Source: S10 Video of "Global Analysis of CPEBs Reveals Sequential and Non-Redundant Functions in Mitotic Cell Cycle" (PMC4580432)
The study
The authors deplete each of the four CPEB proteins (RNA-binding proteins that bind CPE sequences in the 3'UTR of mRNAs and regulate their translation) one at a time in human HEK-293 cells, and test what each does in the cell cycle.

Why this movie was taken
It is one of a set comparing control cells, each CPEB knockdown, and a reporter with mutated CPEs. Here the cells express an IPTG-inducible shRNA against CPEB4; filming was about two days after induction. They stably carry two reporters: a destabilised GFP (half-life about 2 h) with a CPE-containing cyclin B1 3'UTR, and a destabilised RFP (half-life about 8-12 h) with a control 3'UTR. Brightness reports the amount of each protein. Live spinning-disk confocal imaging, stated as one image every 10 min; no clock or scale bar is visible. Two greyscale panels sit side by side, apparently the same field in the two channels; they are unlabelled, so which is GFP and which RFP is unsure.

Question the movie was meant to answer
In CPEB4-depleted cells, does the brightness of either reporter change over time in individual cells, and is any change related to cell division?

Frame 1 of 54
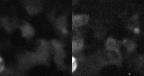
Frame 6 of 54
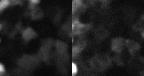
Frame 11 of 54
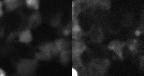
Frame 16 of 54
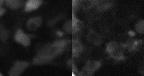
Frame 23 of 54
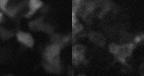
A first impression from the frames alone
Both reporters rise too much and too similarly before division for ordinary growth. The notes measure a near doubling of the left total over about 270 min, with a right-channel gain at least as large, and explain it as growth. HEK-293 cells usually take about 20-24 h to double, so growth over 4.5 h should add only about 15-20%. If the totals really doubled from a steady state, GFP would need about 2.3-fold more synthesis, whereas RFP at a 10 h half-life would need nearly 5-fold more. A parallel rise despite such different half-lives suggests either a shared optical cause, such as the cell moving into the confocal section, or a strong rise in expression common to both reporters. The second would be real biology, for example late-cycle promoter activity or recovery from earlier low expression. The daughters keep most of the total after respreading, which argues against thickness alone.

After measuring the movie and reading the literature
One cell's green climbs; red rise unproven
In the one CPEB4-depleted cell measured, the green reporter rises about 1.5-fold before division, but the matching red rise cannot be told apart from changes in the surrounding tissue until mitosis, when a sudden step suggests an optical rather than a synthetic cause.

What could not be tested comes first: there is no z-stack, volume marker, DNA or RNA measure, and the supplement pictures of RFP (Fig I) and burst counts (Fig J) could not be displayed. Causes below are inference; the numbers are for one cell of one measured in this movie.

The cell left of centre stays compact for about 4.5 h and divides at frames 29-30. It is the cell printed as the CPEB4 example in Fig 3A, which makes the left panel GFP.

GFP does climb: 1.46-1.49-fold in interphase and about 1.6-1.7-fold by mitosis, steadily and with any of four backgrounds. Dark level is constant, edge sharpness nearly so, and the daughters keep the total for about an hour. This beats mass growth but is not the stated doubling. About 1.7-fold more synthesis would do, which growth plus replication of an integrated reporter could supply; a strong-promoter reporter in mouse ES cells doubles nascent RNA after replication, although the source reports unchanged reporter mRNA. Thickening in one confocal section remains possible.

The RFP half is weak. The cell is about 10 grey levels above its surroundings; the interphase gain runs from 1.30 to 1.56 by background, and 27% of 60 shifted masks do as well (8% for the mitotic gain). A step follows at frame 27: core signal 15-18 to 24-27, rim only slightly up. Cytoplasmic RFP entering the former nucleus would do this, and the one S9 cell measured shows core 122 to 240 just before division. Against that, S9's rim rises too (133 to 171), and in our cell nuclear exclusion before the step is faint and absent in some frames. Bleed-through adds at most about a quarter. The nearly five-fold RFP synthesis argument therefore has no firm number under it.

Other movies do not clearly repeat a joint pre-division rise (0 of 5). In the control clump GFP gains 1.47-fold in 4 h while RFP gains 1.16-fold, as growth would give; RFP catches up later. In the CPE-mutant clump GFP grows no faster than mass.

One measurement sits awkwardly with both my reading and the paper: the CPEB4 cell's GFP gain is as large as the control clump's, so a CPE-driven rise is not excluded. The paper reports bursts missing in 96% of such cells and a flat FACS mean; one gradual riser does not overturn that.

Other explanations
1. Cell moves into the confocal plane or thickens. For: single plane, core brightening, rounding, fading surroundings. Against: slow steady climb, edge sharpness nearly constant, area grows too, daughters keep the total for an hour. A z-stack is needed and does not exist. About 25% as main cause.
2. Strong joint rise in expression of both reporters. For: GFP x1.46, RFP x1.5 with one background; mitotic RFP exceeded by only 8% of null masks. Against: interphase RFP within the null; no other movie clearly shows it before division. About 12%.
3. CPE-driven GFP rise despite the CPEB4 shRNA (weak knockdown, or the 4% of cells the paper counts). For: size matches the control clump (x1.47 in 4 h). Against: no fall in GFP total for an hour after division; FACS mean nearly flat. GFP relative to RFP cannot decide it: that ratio changes by 0.95-1.14 depending on background, and the RFP is unreliable. About 15%.
4. Bleed-through as the whole RFP gain. Capped at about a quarter; slope changes abruptly at frame 27. Under 5%.
5. Display rescaling. Dark level constant (5th percentile 10-12). Not supported.

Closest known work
Nearest: PMC4580432 (source, opened): same cell and experiment, RFP reported constant, no GFP burst in most CPEB4-KD cells. Left as new: only that this printed example cell's GFP rises gradually about 1.5-fold.
PMC4801054 (passages opened): strong synthetic-promoter reporter (CAG-lacZ) doubles nascent mRNA after gene replication (1.97 +/- 0.07). Same: late-cycle rise of a transgene. Differs: mouse ES cells, fixed, RNA. It conflicts with the source's statement that reporter mRNA did not change, so it supports replication only by analogy.
PMC6206055 (passages opened): mRNA and protein amounts scale with cell volume; theory.
PMC3723585 (abstract only): yeast tetO transcription dominated by cell-cycle stage.

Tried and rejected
Display rescaling. Simple defocus, not excluded without z. Bleed-through as sole RFP source. Daughters past frame 36 (neighbour in mask; first attempt crashed). S8 fold change from frame 1 (merged mask early on). S9 GFP fold change (up to 80 saturated pixels). Whole-field totals (cells enter; clump masks used). My first draft counted S6 and S11 as repeats of the joint rise; withdrawn, because in S6 the RFP gain in the first 4 h is growth-sized and in S11 the GFP gain is. Literature searches on CMV promoter and cell cycle gave nothing direct.

